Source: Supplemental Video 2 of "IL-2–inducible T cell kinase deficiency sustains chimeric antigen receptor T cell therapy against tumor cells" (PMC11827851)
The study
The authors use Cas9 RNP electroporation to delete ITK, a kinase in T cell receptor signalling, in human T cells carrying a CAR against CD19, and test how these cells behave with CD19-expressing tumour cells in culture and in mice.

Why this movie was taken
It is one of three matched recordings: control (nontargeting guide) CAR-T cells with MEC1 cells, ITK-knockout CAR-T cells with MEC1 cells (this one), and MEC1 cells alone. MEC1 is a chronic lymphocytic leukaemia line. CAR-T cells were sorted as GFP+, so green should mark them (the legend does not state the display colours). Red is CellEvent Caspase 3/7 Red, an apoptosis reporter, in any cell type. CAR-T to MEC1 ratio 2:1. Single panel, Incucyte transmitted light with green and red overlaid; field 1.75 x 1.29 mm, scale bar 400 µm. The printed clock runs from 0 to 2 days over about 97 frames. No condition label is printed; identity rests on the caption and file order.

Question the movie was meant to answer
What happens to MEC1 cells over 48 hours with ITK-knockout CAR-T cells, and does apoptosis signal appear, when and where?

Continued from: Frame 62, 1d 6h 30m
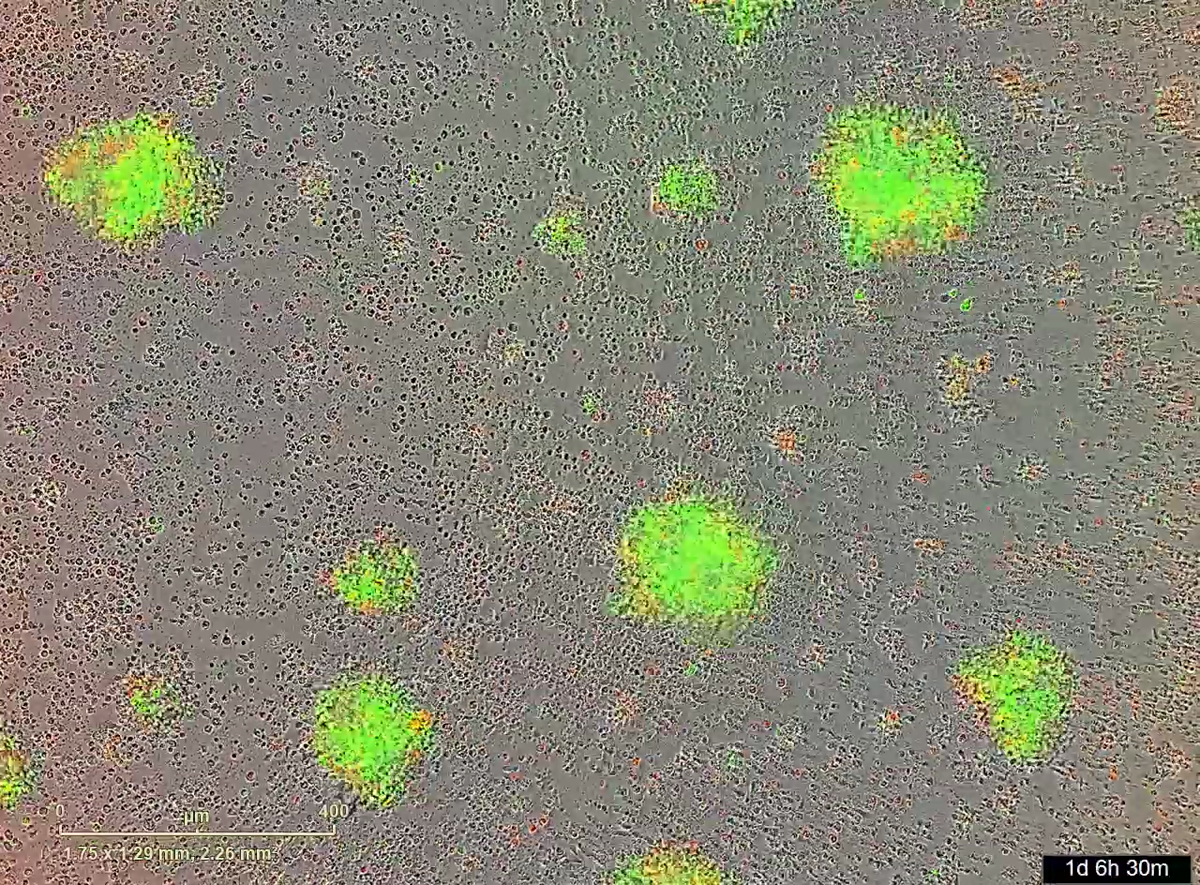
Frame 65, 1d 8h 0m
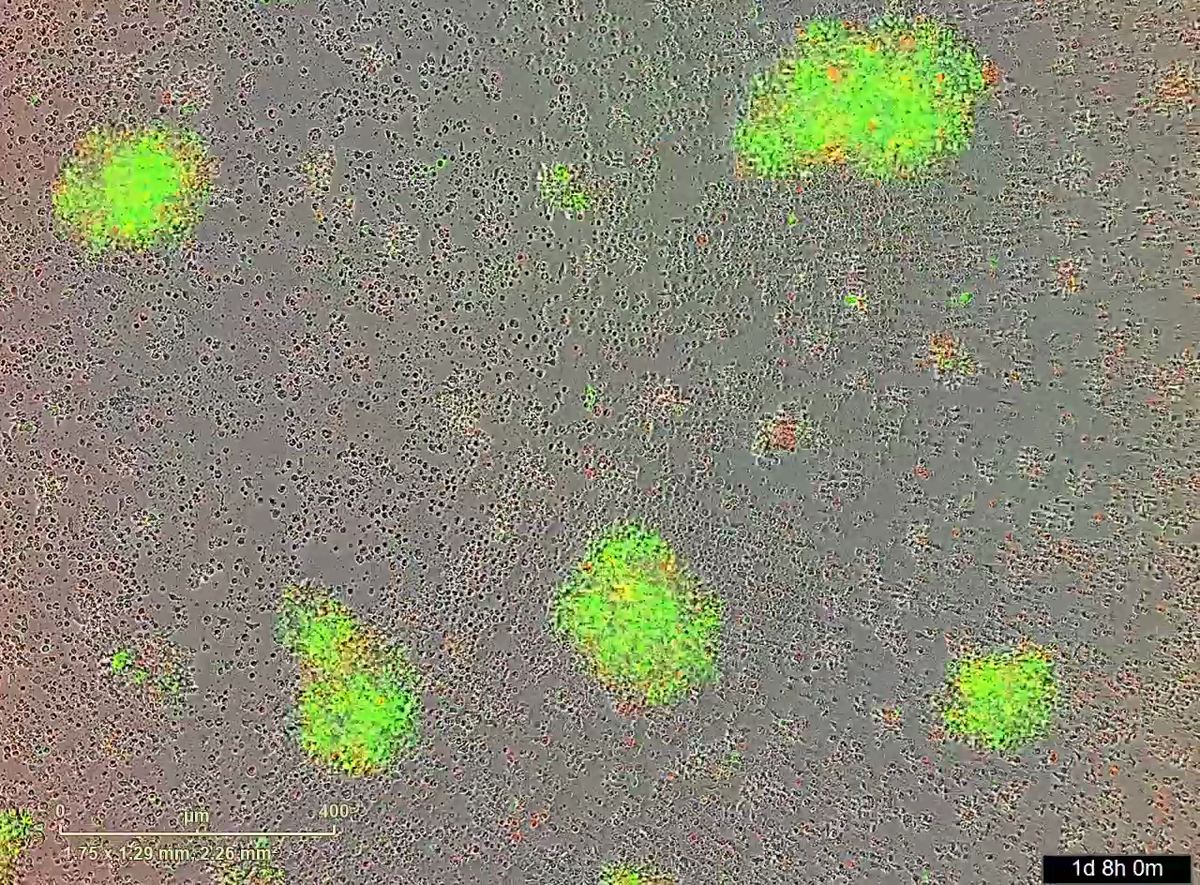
The CAR-T and MEC1 cells are still merging into larger shared aggregates, so adhesion without ITK remains strong past 30 hours. The large upper aggregate is joined by 31.5 hours by what is probably the cluster that sat at the field edge, while a smaller GFP-rich cluster touches it through a narrow bridge. By 32 hours the bridge has widened and the three form one lobed mass about 380 by 235 µm. At 31.5 hours, caspase 3/7 signal lies between two GFP-bright cores; rims carrying dying cells were probably trapped where they met, another route by which death ends up inside an aggregate. Two lower-left clusters join into a pear shape by 32 hours, not yet rounded.

Near the middle, a GFP-poor clump becomes larger and more caspase-positive, through new deaths, gathering of dead cells, or both. Elsewhere caspase signal is patchy and weaker than at 28 hours, including among scattered cells, where GFP cannot hide it. Fewer aggregates reflect fusion here and do not measure MEC1 clearance.

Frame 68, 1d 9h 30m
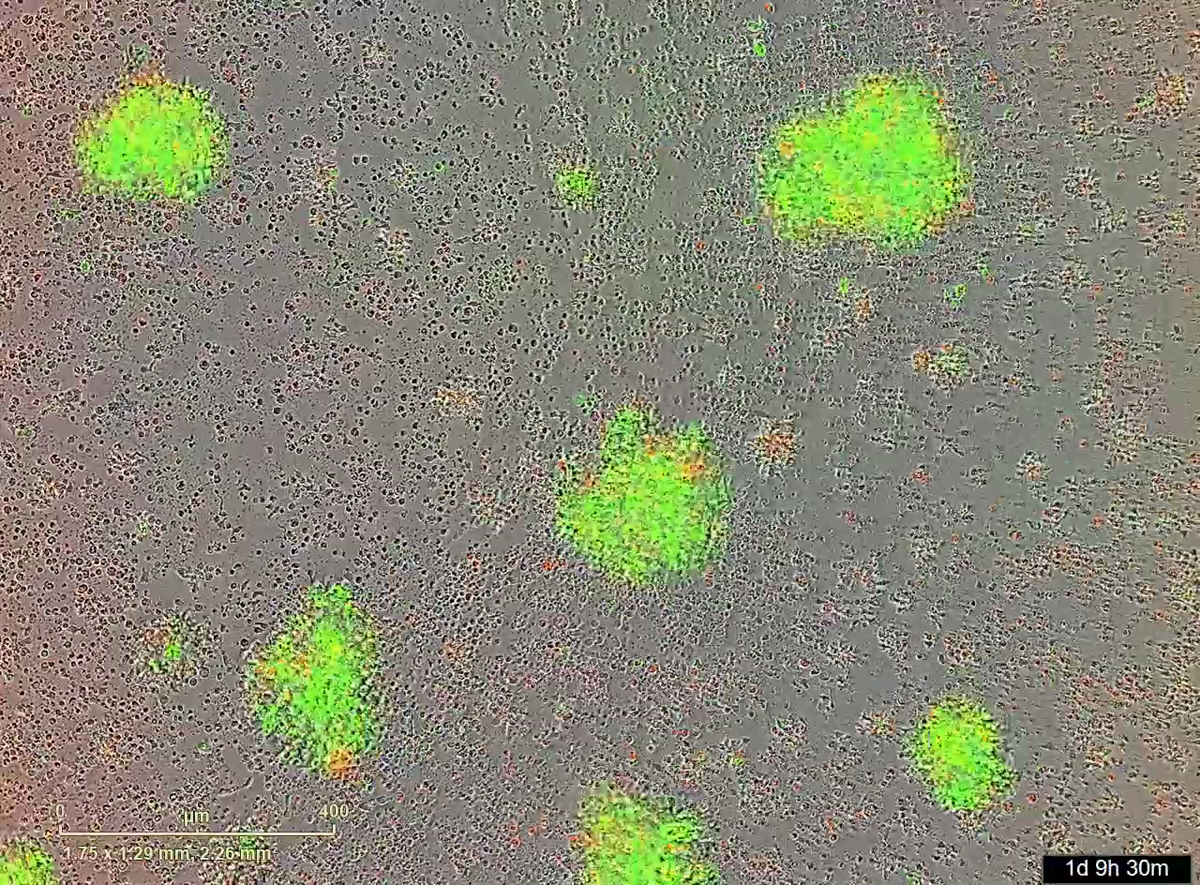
The newly fused CAR-T and MEC1 aggregates are now compacting, the slow phase after joining. The upper three-cluster mass shortens from about 380 to 310 µm while keeping a lobe and notch, and the lower-left pear loses its waist by 33 hours but stays elongated. Cell rearrangement under adhesion and T cell pulling would do this; some cell loss or tilting could also shorten the outline.

The central aggregate travels about 175 µm and grows two projections flanking a caspase 3/7-rich notch, while the lower-right one moves the opposite way. GFP-poor clumps and nearby single cells barely shift, so large aggregates are probably loosely attached and roll or drift over the settled cells. The ground the central mass vacated holds dense, small, mostly caspase-negative cells. Its passage did not visibly trigger widespread death there, but such cells may be T cells or cell remains rather than live MEC1 targets.

A compact caspase patch at the pear's tip fits local death or outward sorting of dead cells, although overall signal is lower than at 30 hours.

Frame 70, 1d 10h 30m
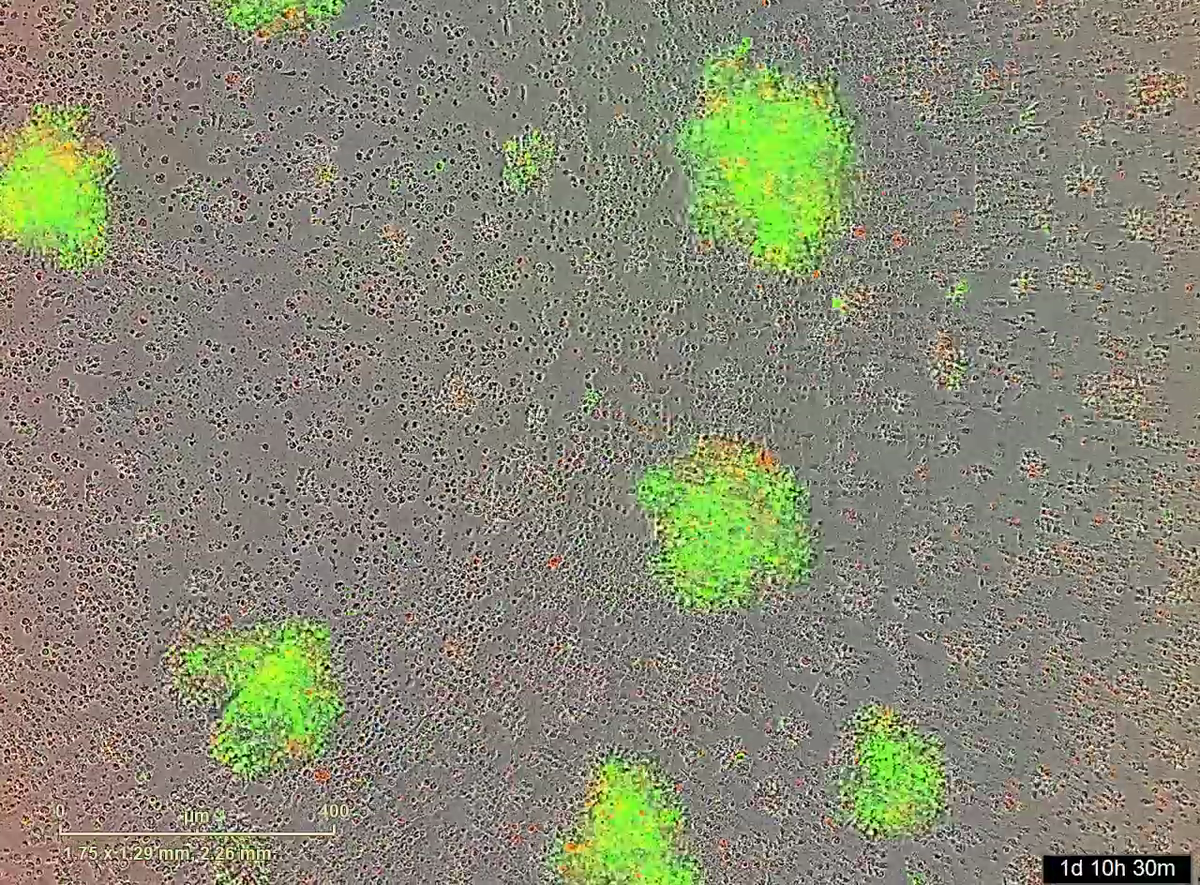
The CAR-T and MEC1 aggregates keep growing by sweeping up smaller neighbours. The central mass drifts about 120 µm onto a GFP-poor, caspase 3/7-positive clump, holds it as a shoulder by 34 hours, and by 34.5 carries a caspase-rich cap across its upper edge. This is a second clear capture of probably dead cells by this mass, so the cap need not mark fresh killing there. The lower-left pear annexes a small mixed cluster between 34 and 34.5 hours, which remains a distinct arm, too recent to have rounded up.

Material is also lost. The compact caspase patch at the pear's tip breaks up, with positive cells now lying just outside it, and single caspase-positive cells appear where the upper mass has withdrawn, probably shed or uncovered. That mass turns from wide to tall, roughly 330 by 255 µm, so reorientation may explain some of its earlier apparent compaction.

Caspase signal shows no overall rise, so redistribution of dead cells outweighs new visible death here; the small negative cells between aggregates leave MEC1 survival open.

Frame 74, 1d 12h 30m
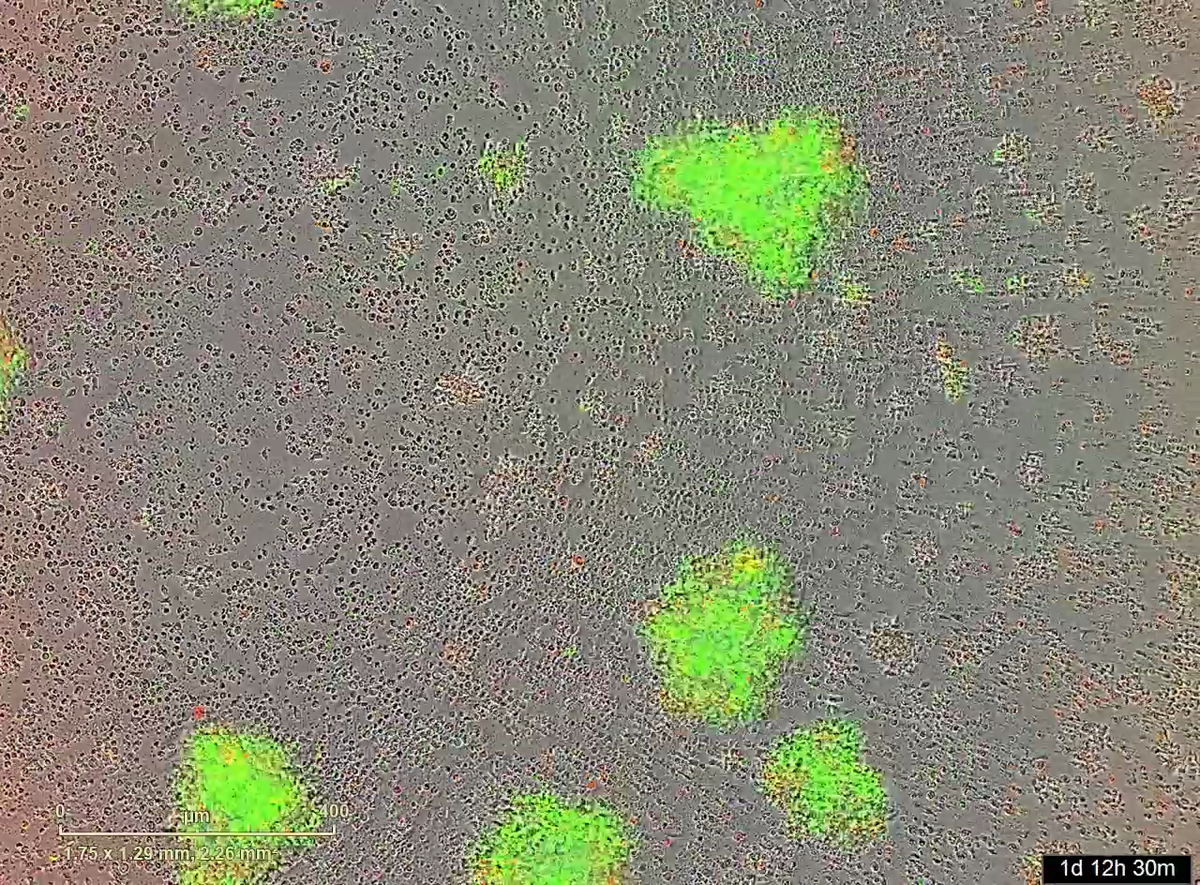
The CAR-T and MEC1 aggregates keep collecting small clumps, but contact alone does not guarantee capture. The central mass changes from capped to lobed, then brushes a GFP-poor clump on its flank at 35.5 hours and leaves it behind, so adhesion there was probably too weak or brief. After drifting about 160 µm overall, it covers a second, caspase 3/7-flecked clump by 36.5 hours and shows a caspase-positive patch at that spot. The lower-right aggregate similarly moves onto a GFP-poor clump by 36 hours and retains it as a caspase-rich edge.

The lower-left aggregate folds in its newly acquired arm: a notch remains at 35.5 hours, narrows by 36 and is largely gone by 36.5, consistent with slow cell rearrangement after fusion. The upper mass instead becomes triangular, about 335 by 270 µm, so compaction is not uniform.

The central cap disperses, probably by mixing, burial or rotation. Caspase signal across the field has fallen to about a quarter of its 20-hour level. Scattered cells, which GFP cannot mask, show a drop too, so fewer new deaths and breakup of old dead cells probably both contribute.

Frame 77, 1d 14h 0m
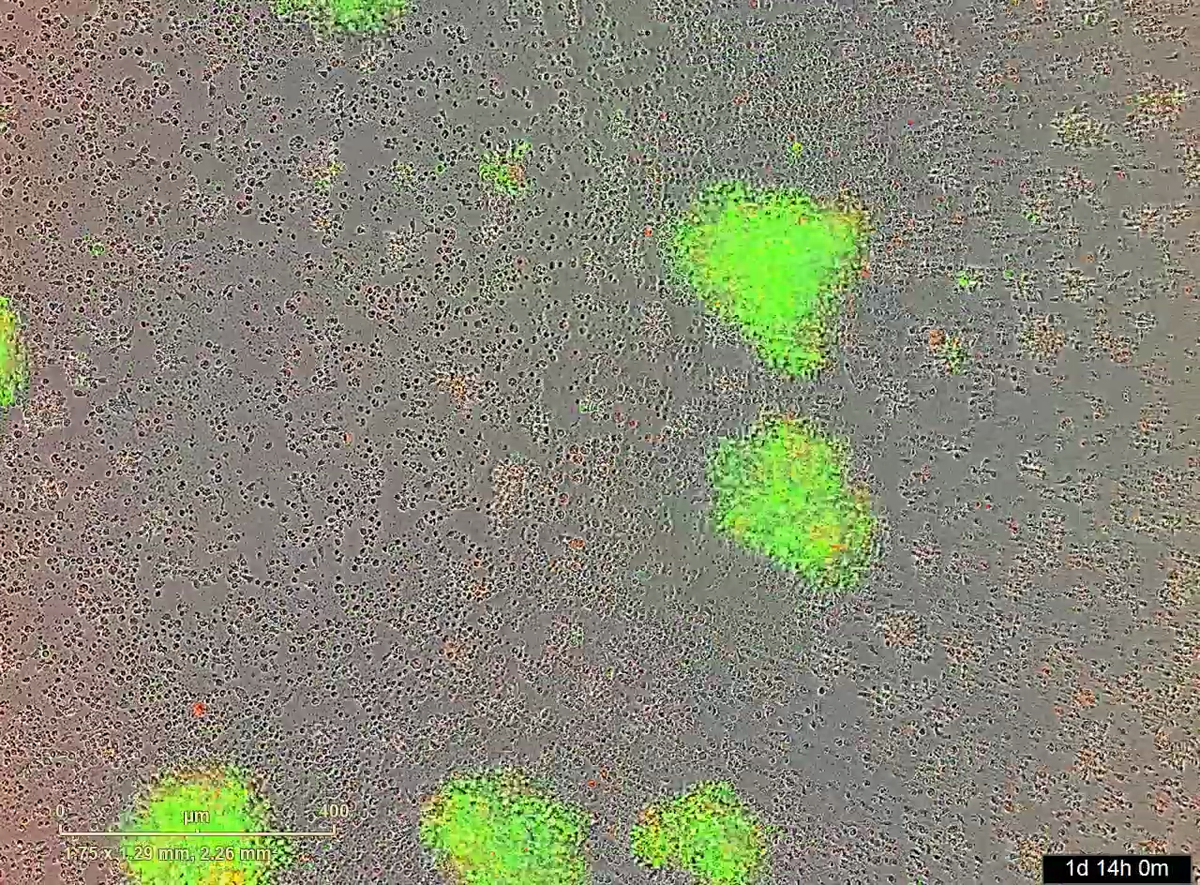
The CAR-T and MEC1 aggregates stay mobile, and two large ones now converge, probably setting up another fusion. The central mass travels roughly 225 µm toward the upper mass, which moves about 120 µm to meet it, narrowing their gap from about 360 to 50 µm. Neighbouring lower aggregates shift sideways instead, so local convection or rolling, perhaps with T cell pulling, fits better than one current. The central mass's caspase 3/7-positive patch lies at its leading top, then on its flank by 37 hours and at its lower side by 38, as expected if the mass rotates.

The upper mass reaches a small mixed clump by 37.5 hours and covers its site by 38, probably capturing it. In another small clump, caspase-positive and GFP-bright cells become distinct neighbours. Those dying cells are probably MEC1, though CAR-T cells that lost GFP remain possible.

Caspase signal stays low overall, and the ground the central mass has left holds mostly small, negative cells.

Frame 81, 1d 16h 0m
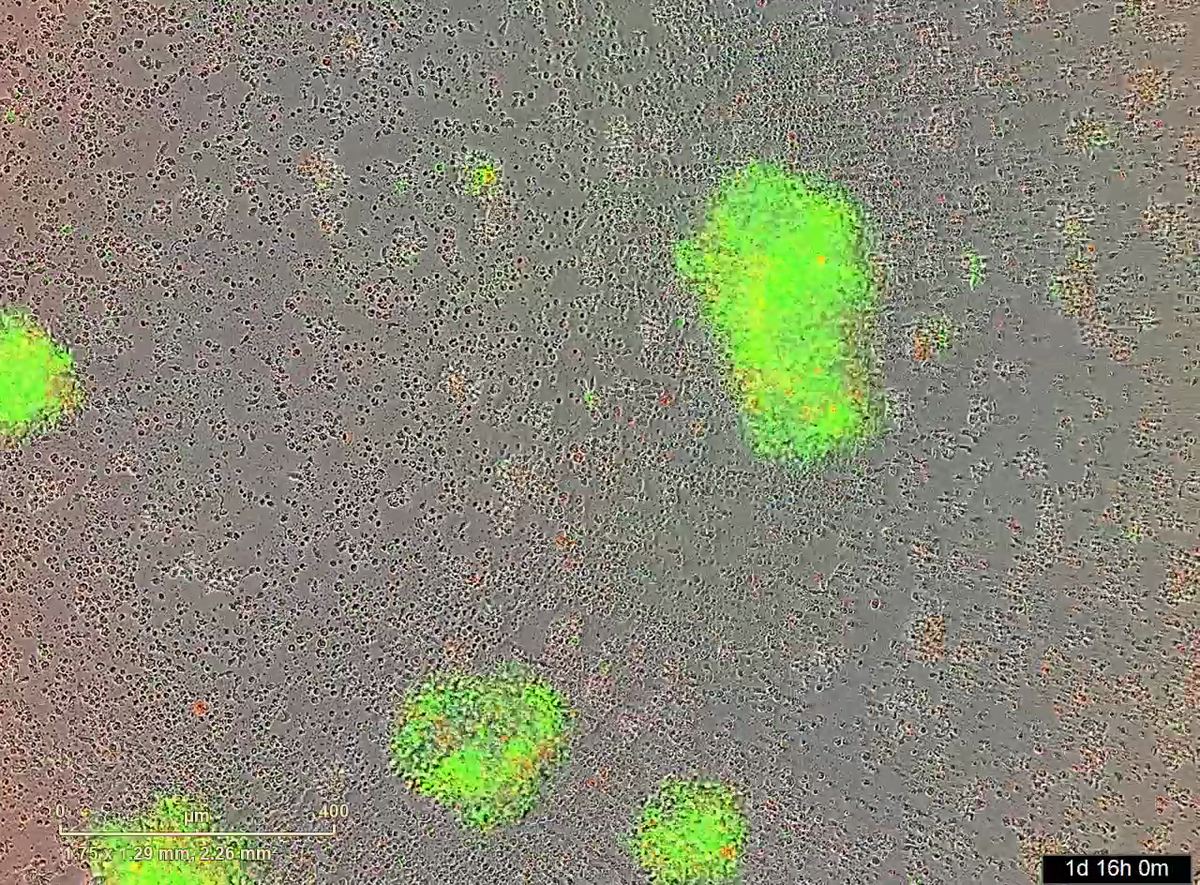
The two large CAR-T and MEC1 aggregates complete the expected fusion, joining fast and then reshaping slowly. A narrow GFP-bearing bridge links them by 38.5 hours, and by 39 hours it has widened into one mass, with overall length down from about 550 to 445 µm. Length then barely changes through 40 hours, but the notch on one flank fills in, consistent with cells rearranging under adhesion and T cell pulling.

Caspase 3/7-positive cells lie across and beside the former junction at 39 to 39.5 hours, supporting the idea that dying rim cells become trapped where aggregates meet. By 40 hours signal persists mainly along one flank and in the lower part, so this need not mean new killing at the junction.

The lower-central aggregate drifts roughly 120 µm fully into view. GFP is patchy and dimmer over much of it, probably reflecting thinner packing or more MEC1 cells, with caspase-positive cells beside its bright core. Caspase signal stays low overall, and the small negative cells between aggregates cannot show whether MEC1 cells survive.

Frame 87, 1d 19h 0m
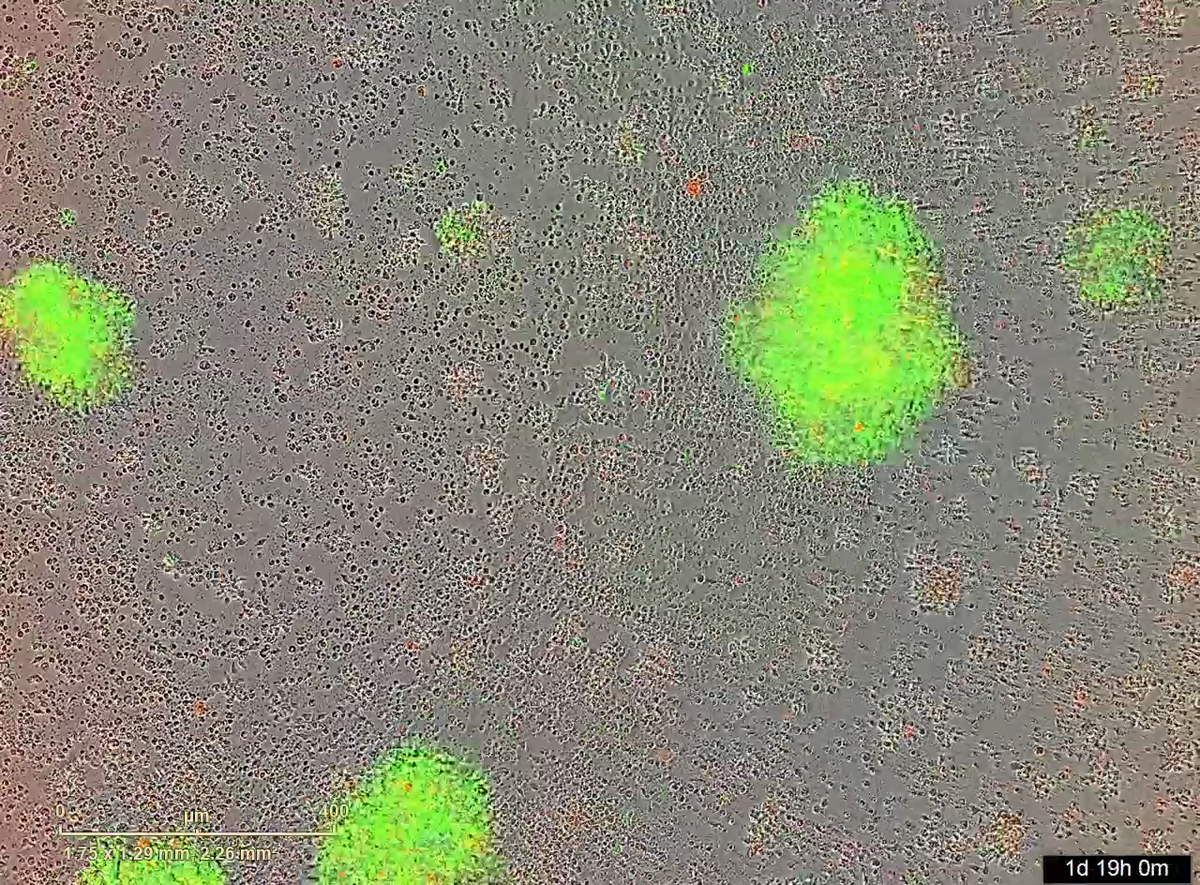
The CAR-T and MEC1 aggregates fuse again while also dropping and collecting probably dead cells. Two lower aggregates converge and join at a narrow contact by 41.5 hours. The smaller swings from beside the larger to above it by 42, as if the pair tumbles, then their waist disappears and the visible part is rounded by 43. Adhesion and cell rearrangement remain strong without ITK.

The central mass shortens from about 440 to 385 µm by 41.5 hours, then becomes lobed and broader, so it is still deforming. At 42 hours its upper notch carries a caspase 3/7-positive patch; by 42.5 the mass has withdrawn and a compact positive remnant stays there, the clearest sign so far of shedding. On its opposite flank it meets a GFP-poor, caspase-flecked clump at 42.5 and covers its site by 43, probably another capture.

A dimmer mixed aggregate drifts in at the right. Negative single cells remain abundant, with no clear overall caspase rise.

